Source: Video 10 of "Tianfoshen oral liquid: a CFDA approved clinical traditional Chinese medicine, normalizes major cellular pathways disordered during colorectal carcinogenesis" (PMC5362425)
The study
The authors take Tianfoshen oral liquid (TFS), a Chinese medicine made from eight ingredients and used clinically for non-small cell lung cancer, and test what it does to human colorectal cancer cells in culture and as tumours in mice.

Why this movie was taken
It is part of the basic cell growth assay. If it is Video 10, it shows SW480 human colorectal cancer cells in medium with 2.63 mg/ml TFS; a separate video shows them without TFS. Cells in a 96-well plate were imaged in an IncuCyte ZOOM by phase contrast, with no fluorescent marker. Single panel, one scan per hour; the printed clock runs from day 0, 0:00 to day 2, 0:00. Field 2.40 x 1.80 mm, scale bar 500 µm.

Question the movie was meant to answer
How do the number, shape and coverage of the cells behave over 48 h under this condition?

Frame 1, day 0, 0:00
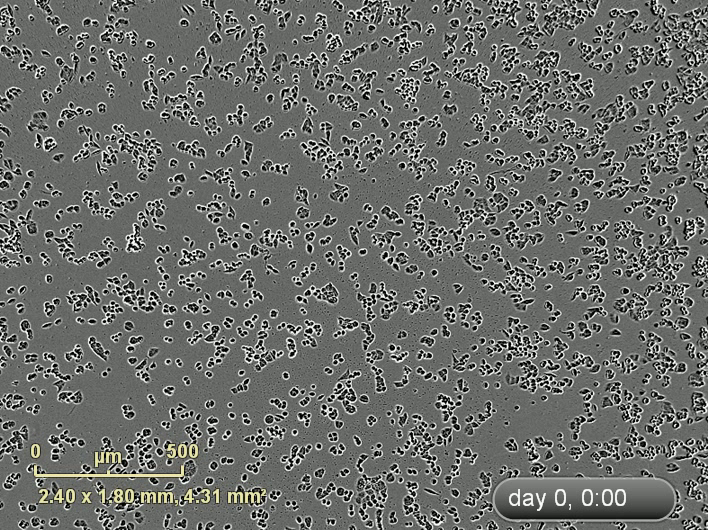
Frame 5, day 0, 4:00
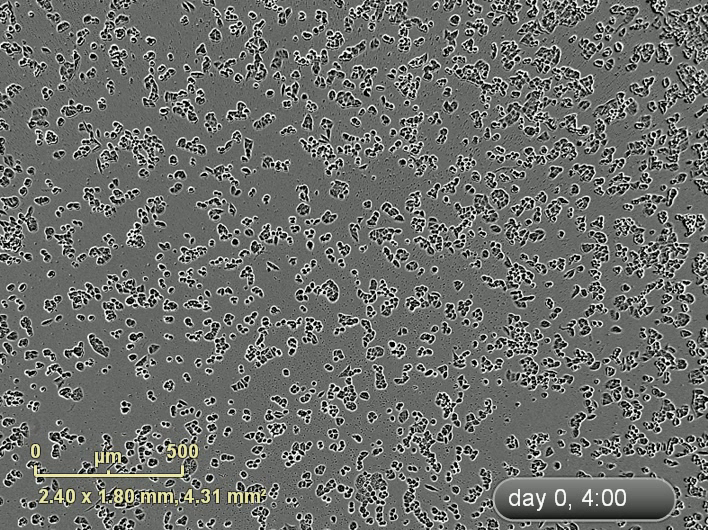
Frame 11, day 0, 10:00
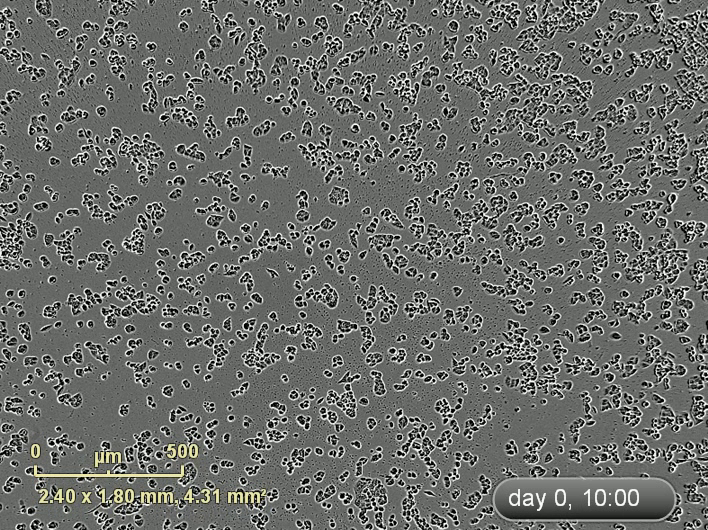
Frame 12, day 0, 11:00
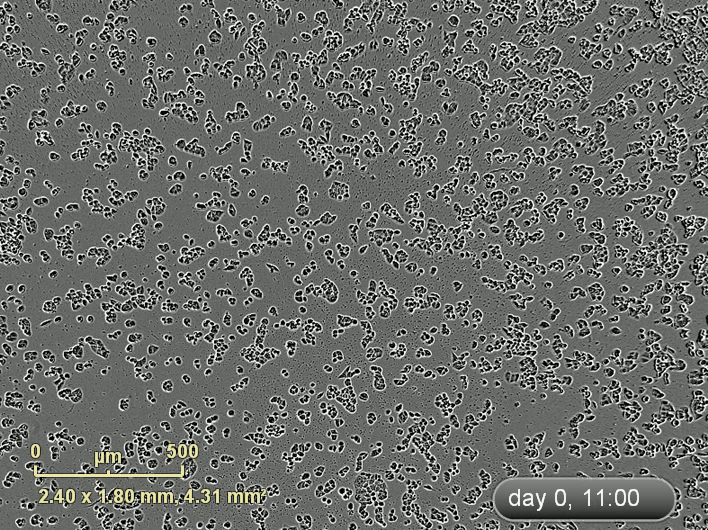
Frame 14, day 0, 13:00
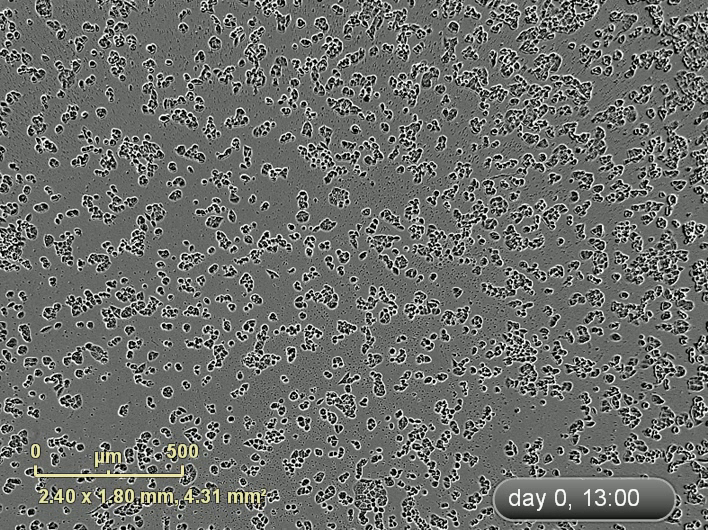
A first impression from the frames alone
Delayed reversal: cover rises until about 14 h, stalls, then falls in place while bare plastic stays open. Seen: cover goes from about 31% to 34% by 13-14 h, holds to 21 h, falls to about 30% by 30 h and then levels off. Smooth groups turn lobed at about the same time in crowded and sparse areas, without mass detachment. Known: contact inhibition should not act on groups that border open plastic, and is weak in APC/KRAS-mutant lines. Inference: a well-wide cause acts with a lag of most of a day, such as a slow-acting compound, a late checkpoint or loss of a medium component. The levelling off after 30 h is as notable as the fall, because progressive killing would be expected to keep lowering cover.

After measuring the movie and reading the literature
Treated cancer cells spread, stop, then shrink slightly
In one presumed herbal-medicine-treated well, colon cancer cells cover slightly more plastic for about 15 hours and then slowly lose that gain while open space remains, whereas the apparently matching untreated well fills up almost completely.

The tests that would name the cause cannot be run here: there is one presumed treated SW480 well, with no nuclear count, death dye or washout. What can be tested is cover, and its course is real in this well.

With specks removed and threshold fixed, cover rises from 44.8% to 49.5% at 14 h, is 45.8% at 29 h and ends at 44.2%. The rise occurs in 48 of 49 tiles, the fall in 45 and a further fall in 35. The later phase is therefore a slower decline, not a plateau, and the stall is its gentle start. Sharpness explains about a third of the early rise but not the fall. At the loosest threshold the fall shrinks to about one point. Sparse tiles peak at frame 15 and dense ones at 17.

Lobing is less secure. Clusters look knobbly by eye, yet outlines measured on several hundred objects become more compact.

The apparent untreated partner, s019, grows from 43.7% to 96.5%, with 49 of 49 tiles rising during the interval in which 45 of 49 fall here. This argues against contact inhibition, ordinary medium ageing and a faulty method. It also shows an early effect: by 8 h the wells have grown x1.06 and x1.18, so the drug is not silent for 14 h. Generality is weak. None of the five other movies rises and then falls; both other presumed treated cancer wells still rise in 38 of 49 tiles.

The best reading is ordinary: TFS slows growth and the balance then turns slightly negative. The paper adds TFS about 30 min before imaging, plots SW480 inhibition of about 9, 13 and 32% at 12, 24 and 48 h, and reports G0/G1 arrest and apoptosis in HT-29. It gives no hourly curve, and the supplement has none. A slow-acting compound is supported; arrest with contraction alone is not excluded; a missing medium component is unlikely.

After 30 h the cells still change shape: one-hour correlation is 0.75-0.77 against 0.93-0.96 for an unchanged image. They are not all inert, but survival is unproved. Toad venom steroids, an ingredient class active on colorectal lines over 24-72 h, are a plausible untested cause. What is left as new is a single-well time course of a reported drug effect.

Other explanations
1. Focus or threshold artefact (4%). For: the fall is only about 1 point at t=25; sharpness changes early. Against: slopes keep sign after adjustment; the control rises under the same masks.
2. Well-wide stress or medium loss unrelated to TFS (8%). For: no replicate. Against: the presumed matching well, same protocol, grows in 49/49 tiles.
3. Contact inhibition (1%). Against: half the plastic is open; sparse half turns at fr 15, dense at fr 17.
4. Arrest and cell contraction with no death (25%). For: no mass detachment, more compact outlines, continued shape change. Against: AnnexinV in HT-29 at this dose, about 15%. Cannot be excluded here.
5. All cells dead by 30 h (10%). For: decline slows. Against: correlation stays far below ceiling and falls with lag, 0.75 to 0.37 from 1 to 8 h; drifting debris and hour-to-hour focus are not in that ceiling.
6. Mislabelled movie (5%). Against: look of s019 and main match and s019 behaves as untreated.

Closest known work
Nearest: PMC5362425 (source; opened): same experiment as inhibition bars. Left as new: only that absolute SW480 cover peaks near 15 h and slips back, in one well.
PMC9656328 (opened): bufalin on SW480, DLD1, HCT116; SW480 least sensitive of three (IC50 30 nM at 72 h), LIVE/DEAD at 48 h. Same lines; pure compound, endpoints only.
PMC5352212 (opened): cinobufagin on HCT-116/HT-29; viability loss from 24 h, greater at 48-72 h, G2/M disturbance, apoptosis, colon epithelium spared. Same slow loss; other lines, G2/M rather than G0/G1, no hourly imaging.
PMC6070819 (opened): bacopaside II, time-lapse morphology in SW480 and others; divisions stop, then shrinkage and blebbing. Same kind of sequence; different agent, vacuoles, many cells detach at the top dose.
PMC2788214 (opened): cardiac glycosides kill human cells by blocking protein synthesis; possible slow mechanism, other system.
PMC4685085 (search listing only): bufalin, HCT116, apoptosis.

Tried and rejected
SD thresholds of 8-22 gave a false steady rise from specks; replaced by size-opened masks at 25-40. Speck density rises in the presumed control too, so it is no death marker. Internal bright maxima and bright fraction flat in main. Lobing: form factor and solidity moved opposite to the claim, earlier median solidity showed no trend, so lobing is left as an impression by eye. My first claim that delayed contraction repeats in treated DLD-1 is withdrawn: at the fixed threshold 38/49 tiles rise there and only the loosest threshold falls. A strict plateau after 30 h is rejected (35/49 tiles still fall).

